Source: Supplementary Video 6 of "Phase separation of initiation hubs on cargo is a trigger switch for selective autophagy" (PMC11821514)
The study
The authors use budding yeast and human cells to ask how autophagy proteins assemble on the surface of cargo destined for selective degradation, and how the strength of receptor–cargo binding affects this. Atg11 is a scaffold protein recruited to cargo by its receptor; Ape1 is a cargo that forms a membrane-less complex.

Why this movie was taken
It is one of twelve live-cell examples (Videos 1–12) of GFP–Atg11 in growing yeast. Cells express BFP–Ape1 from its endogenous promoter plus untagged Ape1 from a copper-inducible promoter (50 µM CuSO4), which enlarges the Ape1 complex. Green is taken to be GFP–Atg11; BFP–Ape1 and the vacuole marker Vac8-mCherry (present in the related figure panel) do not appear in the two frames seen. The file is a single 20 × 20 pixel crop with no labels, clock or scale bar. The methods give 20 s between frames for kymograph time-lapses, probably applicable here; many file frames are repeats. Which figure example this is remains unsure.

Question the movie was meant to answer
How does the GFP–Atg11 signal at the Ape1 complex behave over time, in position, shape and brightness?

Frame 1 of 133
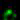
The surface of an enlarged Ape1 complex is the likely platform here, and the GFP–Atg11 on it is already unevenly distributed. Ape1 is a vacuolar aminopeptidase whose precursor condenses into a membrane-less body in the cytosol. In the normal Cvt pathway, known from other work, the receptor Atg19 coats this body and, once phosphorylated, binds Atg11. Atg11 then gathers the Atg1 kinase and Atg9 vesicles, so that a phagophore grows around the cargo beside the vacuole. Copper-driven extra Ape1 makes the cargo large enough to ask where on its surface Atg11 goes. If receptors hold the cargo loosely, receptor–Atg11 assemblies could move sideways and cluster; if they bind tightly, Atg11 should stay spread out.

In this frame, GFP–Atg11 is concentrated in one dominant patch, with a weaker band trailing from one side and a smaller separate spot on the other, around a region almost free of signal. This arrangement fits a partial coat on a cargo whose interior excludes Atg11, with one focus enriched. The cargo outline is my inference, since BFP–Ape1 is not evident, and the crop is only a few pixels across the patch. Whether the focus is a stable initiation site or a passing cluster, one frame cannot say.

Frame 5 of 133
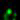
GFP–Atg11 keeps its uneven distribution over this short interval, probably only one or a few 20-s steps because many file frames repeat. The dominant patch holds its position, while the weaker band and the separate smaller spot also persist, so the enrichment seen at the start was not a momentary fluctuation. For that to happen, Atg11 must either stay bound or be replaced at the same site about as fast as it leaves. Total fluorescence cannot tell these apart.

The patch looks slightly brighter and narrower, and the shoulder joining it to the band is dimmer. That is the direction expected if receptor-bound Atg11 were drifting sideways into the focus. However, the difference is only about a pixel wide, and noise, focus drift or a slight rotation of the Ape1 complex would look the same, so I would not yet call it clustering.

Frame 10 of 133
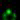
The Ape1 complex now looks more like a cargo with Atg11 along much of its visible edge and one enriched focus, rather than one where Atg11 is draining into a single spot. GFP–Atg11 still peaks in the same patch, but the two weaker arms on either side are easier to trace and curve around a signal-poor centre. The arm on the side of the separate spot has gained most, so that spot is probably part of the same coat, and the case for a surface layer that excludes Atg11 from the cargo interior is stronger.

The patch is slightly broader and less intense at its peak, so the narrowing I noted at frame 5 did not continue and looks like fluctuation. Atg11 may have spread or newly bound along the flanks, but a small rotation or focus shift of the complex could also bring more of its rim into view. The focus staying put argues against rapid wandering on this timescale.

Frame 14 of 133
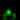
GFP–Atg11 keeps the same arrangement on the presumed Ape1 complex, one enriched focus, two dimmer arms and a centre almost free of signal, but the balance tips toward the focus. Both arms fade, the one opposite the smaller spot by about 16% and the spot's by about 9%, while the focus holds or gains slightly. That is the direction expected if receptor-bound Atg11 drained from the flanks into the focus. The focus gains much less than the arms lose, however, so most of the lost Atg11 signal is not recovered there; release to the cytosol, bleaching or a tilt of the complex would also dim the arms. The focus does not disperse along the rim, which argues against the outward spreading I considered at frame 10.

The patch bulges slightly toward the signal-poor centre, by too little to mean that Atg11 is entering the cargo; noise or a small tilt is likelier. A focus that persists while the flanks fade would fit Atg11 held more firmly there, perhaps by its own self-association or by Atg9 vesicles. That is a guess, because neither partner is labelled here.

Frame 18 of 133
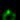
GFP–Atg11 stays enriched at the same site on the presumed Ape1 complex, still joined to a dimmer coat. The slight bulge toward the cargo centre has gone and the interior is at least as dark as before, which supports reading it as noise or tilt rather than Atg11 entering the condensate.

The focus loses about a sixth of its signal, its largest drop so far, the arm on one flank now runs into it more continuously and gains about a tenth, and the separate spot on the other flank weakens. This reverses the balance of frame 14: if Atg11 were steadily draining into the focus, the focus should gain as the flanks lose, yet here the focus and one flank dim together while the other arm strengthens. Exchange of Atg11 with the cytosol, limited movement along the receptor layer, or a small rotation of the complex could each produce this. The arm recovers only part of what the focus loses, so direct transfer is not shown; bleaching or a focus shift could account for the rest.

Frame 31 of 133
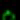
GFP–Atg11 still forms one dominant focus on a coat around the presumed Ape1 complex, and the coat now reads as a nearly continuous arch, with faint signal bridging the focus and the formerly separate spot. This strengthens the view that both belong to one surface layer.

The focus dims, partly recovers and dims again. The recovery argues that bleaching alone does not explain the dimming at frame 18, and the swings look like fluctuation or focus drift. The smaller spot also rebounds, so its weakening at frame 18 was not a lasting loss.

That smaller spot then appears a pixel or two farther along the rim, away from the focus, and stays there in the last two views. Simple in-plane rotation would carry the focus the same way, yet it barely moves. Atg11 may have shifted locally with its receptors, or unbound and rebound nearby; tilt remains possible. Either way, the two enrichments are not merging here.

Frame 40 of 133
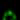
The Ape1 complex has probably rotated slightly, carrying its Atg11 coat with it. Between the last two views, the GFP–Atg11 focus moves a couple of pixels along the rim toward the smaller spot, its first clear displacement. The smaller spot also moves farther round, so the gap between them barely changes. Turning of the whole cargo would do this; if Atg11 slid into a common cluster, the gap should close. A small translation or tilt could contribute, and with so few pixels I cannot exclude independent movement of the focus.

On the other flank, Atg11 now looks beaded, with a distinct spot separated from the focus by a dimmer stretch. Local accumulation could explain it, but so could the focus moving off and exposing an uneven coat. The focus remains brightest without draining either arm.

The smaller spot's shift at frame 31 reversed before this movement, so I no longer read it as a lasting relocation.

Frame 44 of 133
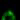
The Atg11 coat is rearranging unevenly around the presumed Ape1 complex, and rigid turning alone no longer explains it easily. The GFP–Atg11 focus stays where it was but stretches toward the smaller spot. That spot sits about a pixel closer, with a brighter bridge between them, so the gap that held at frame 40 has narrowed. Local sliding of receptor-bound Atg11, or new binding in the gap, could do this. So could a sideways shift of the cargo, since both lower flanks are displaced in the same direction while only the focus stays put. In that case the focus would have moved relative to the cargo.

On the opposite flank, the bead seen at frame 40 has faded into a dim stretch, while Atg11 farther along that arm is brighter. The bead was therefore short-lived, and its Atg11 may have moved down the arm or been released, though signal could also have entered from beyond the crop. The focus has not drained this arm, and one step cannot establish merging.

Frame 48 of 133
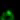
The presumed Ape1 complex is probably drifting as a unit with its Atg11 coat. In a single step, the GFP–Atg11 focus shifts by about a tenth of the arch's width away from the smaller spot's flank, the same direction in which both flanks moved at frame 44, and both flanks move that way again. The focus stretch and narrowed gap I raised at frame 44 therefore do not develop into merging: the bridge opens again, and the smaller spot fades into a diffuse band.

Atg11 is also redistributed along the rim. The focus gains almost a tenth and the spot's side loses a similar share, the direction expected if receptor-bound Atg11 moved from that flank into the focus. The opposite arm does not take part: its peak falls, but it broadens and keeps nearly all its summed Atg11, so it has spread rather than drained. A tilt or focus drift of the cargo could produce both changes, and Atg11 exchange with the cytosol could contribute. The change would need to persist before I called it clustering.

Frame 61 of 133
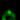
The Atg11 coat is keeping its separate foci rather than consolidating, and the inequality seen at frame 48 does not last. The GFP–Atg11 focus first draws out toward the flank where Atg11 had become a diffuse band, then rounds up again. By the last view it is dimmer, while a discrete spot stands out on that flank. The opposite arm first loses about a quarter of its lower-end signal, then regains it in the last step. Steady one-way flow into the focus would not refill that arm, so the clustering hint at frame 48 is weakened; the loss and return could be exchange with the cytosol, or the arm tilting or moving out of the crop and back.

The presumed Ape1 complex also seems to drift back toward the spot's side. Both arms shift that way by about a tenth of the arch's width, and the focus by less. Drift plus tilt could explain this, but Atg11 may also be regrouping locally. The spot appears higher on the arm, nearer the focus, with a dimmer gap still between them. Only its persistence or further approach would suggest that the two are joining.

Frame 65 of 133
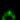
The Atg11 coat again keeps its foci apart: the approach I flagged at frame 61 does not continue. The peak of the smaller GFP–Atg11 spot now lies farther round the rim from the dominant focus and is slightly brighter, while the focus barely moves sideways. Rigid in-plane turning of the Ape1 complex should carry both, so Atg11 may have shifted locally with its receptors, or left one site and bound at another; a tilt of the cargo would also fit.

The coat as a whole loses about a tenth of its signal. The focus becomes narrower and slightly dimmer, and the opposite arm falls by about as much as the whole, although its shoulder next to the focus strengthens a little. A loss shared by the focus and the arms, with no site gaining to match, suits bleaching, a focus shift or release of Atg11 to the cytosol better than flow into the focus. Atg11 between spot and focus remains continuous, so the spot still looks like part of the same coat, and the darker centre on the spot's side again places Atg11 at the presumed surface. Repeated approach and separation suggests local fluctuation around persistent enrichments rather than progressive coalescence.

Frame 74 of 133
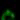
The Atg11 coat is becoming more even, probably while the Ape1 complex turns. The GFP–Atg11 focus first broadens in place, then in the last step dims clearly and shifts one to two pixels toward the opposite arm. The smaller spot follows in the same sense round the rim, so the gap between them hardly changes. Shared movement fits turning of the cargo, here opposite to that at frame 40, better than Atg11 sliding into a common cluster. The opposite arm barely moves, however, so tilt or uneven surface movement remains possible.

As the focus weakens, Atg11 bridges it more continuously to both arms, and the smaller spot is now nearly as bright. The opposite shoulder had dimmed before refilling, so this was not steady spreading. Atg11 may have spread sideways or exchanged with the cytosol, although defocus would also dim and broaden the focus. Its dominance is therefore not fixed, and nothing supports progressive collection into it.

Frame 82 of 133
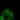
The Atg11 coat now has its strongest visible enrichment on the opposite arm, and the original focus has lost its dominance. GFP–Atg11 first brightens in that arm while the focus dims by about a sixth, with the coat almost still. In the last step the focus flattens into a dim, broad band and the smaller spot also weakens, while the arm widens and stays bright. The arm's abrupt upper end comes from video compression, which may exaggerate its peak, but its summed signal rises by about a quarter, so some gain is real within the crop. The focus has meanwhile lost over half its starting brightness, so its own fading accounts for most of the change of rank.

Both arms, the focus and the signal-poor centre shift slightly toward the bright arm in the last step, so the presumed Ape1 complex is probably drifting as a whole, more than turning as I suggested at frame 74.

Bleaching or uniform defocus should not brighten one arm. Atg11 may have moved along the receptor layer or exchanged through the cytosol, but tilt, or signal entering from beyond the crop, would look similar. The shoulder between focus and arm dims at the end, while the focus stays bridged to the smaller spot. Enrichment therefore seems able to change rank between sites, but direct transfer is not shown.

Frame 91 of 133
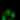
The Ape1 complex is probably drifting back while the Atg11 on its coat gathers again into separate patches. The opposite arm, the original focus, the smaller spot and the signal-poor centre all move toward the spot's side, reversing the drift at frame 82. The arm and the spot move by one to two tenths of the arch's width and the focus by less, and in the last step the gap between focus and spot widens. Drift of the whole cargo explains the shared direction, but a tilt or local movement of the patches must be added.

GFP–Atg11 stays strongest in the opposite arm, which narrows and then broadens again, so the switch in dominance has persisted. The arm's outer side is now clear of the crop edge, though its lower end is still cut off. In the last step the smaller spot becomes compact and slightly brighter than the original focus, just as the coat between them dims. Local gathering of receptor-bound Atg11 would fit this, as would exchange with the cytosol or tilt. The patches remain apart, again arguing against collection into one site.

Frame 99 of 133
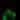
The Ape1 complex probably continues its slow drift toward the spot's side, carrying three separate Atg11 patches with it. The opposite arm, the original focus and the smaller spot each end about a pixel farther that way, and the gap between focus and spot is essentially unchanged. This again suits movement of the whole cargo better than sliding of the patches.

Brightness, by contrast, trades back and forth along the coat. GFP–Atg11 first broadens and brightens in the original focus while the spot shrinks; then the focus dims and the spot recovers, ending slightly broader. Atg11 exchange with the cytosol or short-range movement among receptors could cause this, as could tilt, and the reversal gives no net transfer. The shoulder toward the opposite arm fills in partly, so the coat looks more continuous. That arm remains brightest and ends narrower, without drawing in the other patches, so the frames still show fluctuating local enrichment rather than coalescence.

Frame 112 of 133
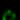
The Ape1 complex keeps its three Atg11 patches, and the whole visible coat ends about a sixth dimmer, with no patch keeping a gain at the others' expense. The original GFP–Atg11 focus first brightens and becomes compact while the coat bridging it to the smaller spot fades, the pattern expected if receptor-bound Atg11 gathered locally. The gain is lost by the next change: the focus dims and draws out toward the opposite arm, the smaller spot lengthens down its flank, away from the focus, and the opposite arm brightens for that view.

In the last step all three patches dim. The smaller spot's peak loses most, about a quarter, and the opposite arm, still brightest, about 15%; the focus loses some peak brightness but little summed signal. A loss shared by all three suits a focus shift, bleaching or release of Atg11 to the cytosol better than transfer between patches. Coat continues down the spot's flank around a dark centre, so the cargo still appears to exclude Atg11. The drift toward the spot's side has stopped and partly reversed, and the gap between focus and spot is slightly wider, again against coalescence.

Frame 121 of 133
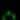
The Atg11 coat is evening out again, because the opposite arm loses the dominance it had held since frame 82 while the other two patches hold. That arm loses about a third of its GFP–Atg11 signal over the two steps. The original focus first becomes brighter at its peak, and in the last step the smaller spot becomes compact and at least as bright as the arm. Neither patch gains appreciably in summed signal, so Atg11 is gathering locally, or coming into sharper focus, rather than receiving what the arm lost. The coat as a whole falls by a further sixth or so, and the losses at frame 112 are therefore not made good.

Uniform bleaching cannot explain an arm that fades while two patches hold; unbinding from the arm or tilt could. The arm's peak may also be slipping past the crop edge, so its loss need not be real.

The focus and spot both shift slightly toward the cargo's cut-off side in the last step, keeping their spacing, which suits drift or tilt of the Ape1 complex. The border of the dark centre barely follows, but compression fixes that border in place and it cannot decide between them. The three patches stay linked by dimmer coat, again without coalescing.

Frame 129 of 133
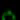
The Atg11 coat keeps its three patches and their separation, and the arm's loss of dominance at frame 121 was not lasting. GFP–Atg11 first broadens in the original focus, which shifts toward the smaller spot by about a tenth of the arch's width while the coat between them strengthens and the spot dims slightly. In the last step the focus stays put sideways, the spot's peak slips farther down its flank, and the bridge weakens. The gap between them therefore ends unchanged, and the two have not merged.

Meanwhile, the opposite side gains almost half again in Atg11, mostly by filling the shoulder between focus and arm, while the spot's side loses about a sixth. The arm becomes narrow and again the brightest site, slightly farther from the cargo centre, though video compression may exaggerate its peak. Drift or turning of the Ape1 complex alone would not change the two flanks in opposite senses. Local movement or exchange of receptor-bound Atg11 probably contributes, although tilt remains possible. The dark interior again suggests that Atg11 stays on the surface.

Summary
Atg11 links receptor-coated cargo to the autophagy machinery. In the Cvt pathway, known from other work, Atg19 on the Ape1 condensate recruits it, and clustered Atg11 then recruits Atg9 vesicles (PMC8814668) and the Atg1 kinase. Here Atg11 probably coats part of an enlarged Ape1 complex, because GFP–Atg11 forms an arch around a dark centre throughout. The cargo itself is not visible, and the crop cuts off part of it. In three companion videos with a wider view, GFP–Atg11 forms a closed or nearly closed ring with several foci beside the vacuole, so this arch is probably part of such a ring.

The file has no clock; its 31 different images would span about 10 minutes at 20 s each, so I give times as frames. Atg11 starts with one dominant focus, a weaker arm and a smaller spot (frame 1). The arch becomes more continuous by frames 18–31. The focus and flanks then fluctuate and shift slightly, partly from cargo drift or tilt (frames 40–74). The opposite arm becomes the brightest site by about frame 82, briefly loses that lead near 121 and regains it by 129. The original focus ends much dimmer, and the three patches never visibly merge.

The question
The movie answers it partly. In position, Atg11 stays at the presumed cargo rim, with patches moving only by one to three tenths of the arch's width and often back again (frames 40, 48, 82, 91). In shape, it remains an uneven, mostly continuous arch with two or three enrichments, neither becoming uniform nor collapsing into one punctum. In brightness, the whole coat loses about 40% of its signal, and the focus peak falls to about 40% of its start. The opposite arm gains roughly half at most (frames 61–108) and then ends close to its starting level, so its final lead comes mainly from the focus fading. The companion videos also dim, by about 20–60%, so bleaching probably explains part of the loss, though not its unevenness.

This is more consistent with limited lateral movement, or local exchange, than with progressive clustering: single steps that look like draining into the focus (frames 14, 48) are not sustained. It does not establish how tightly the receptor binds, because this example's genotype is unknown and one blurred, truncated view cannot separate molecular movement from tilt, defocus or bleaching.

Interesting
First, the strongest Atg11 site changes from the original focus to the opposite arm (frames 74–91). Enriched sites may compete for a limited Atg11 pool, but from step to step the focus and that arm do not trade signal, and the focus and the spot's side do so only weakly. Confidence is moderate for the change of rank, since the arm's peak is sharpened by video compression and its end is cut off, and low for competition. Photobleaching one patch and following recovery there and loss elsewhere, in three dimensions, would distinguish exchange from sliding or tilt.

Second, the patches approach and separate but stay distinct (frames 40–65, 91–129). Something may hold them apart, such as Atg9 vesicles, vacuole contact or slow receptor diffusion. Confidence is moderate for separation, low for cause. Imaging Atg9, Atg19 and Vac8 together, and repeating this without Atg9 or Vac8, would test it.

Third, Atg11 still marks the presumed cargo at frame 129, with no visible engulfment or delivery. In other work on cells overexpressing Ape1, Atg8 was only a dot near the vacuole during growth, and a cup-shaped membrane appeared after rapamycin (PMC5509253), so engulfment may simply not be induced in these growing cells. The cargo may instead be too big to enclose, or the movie too short. Confidence is low. Longer imaging with Atg8 and BFP–Ape1, with and without rapamycin and across copper doses, would help.

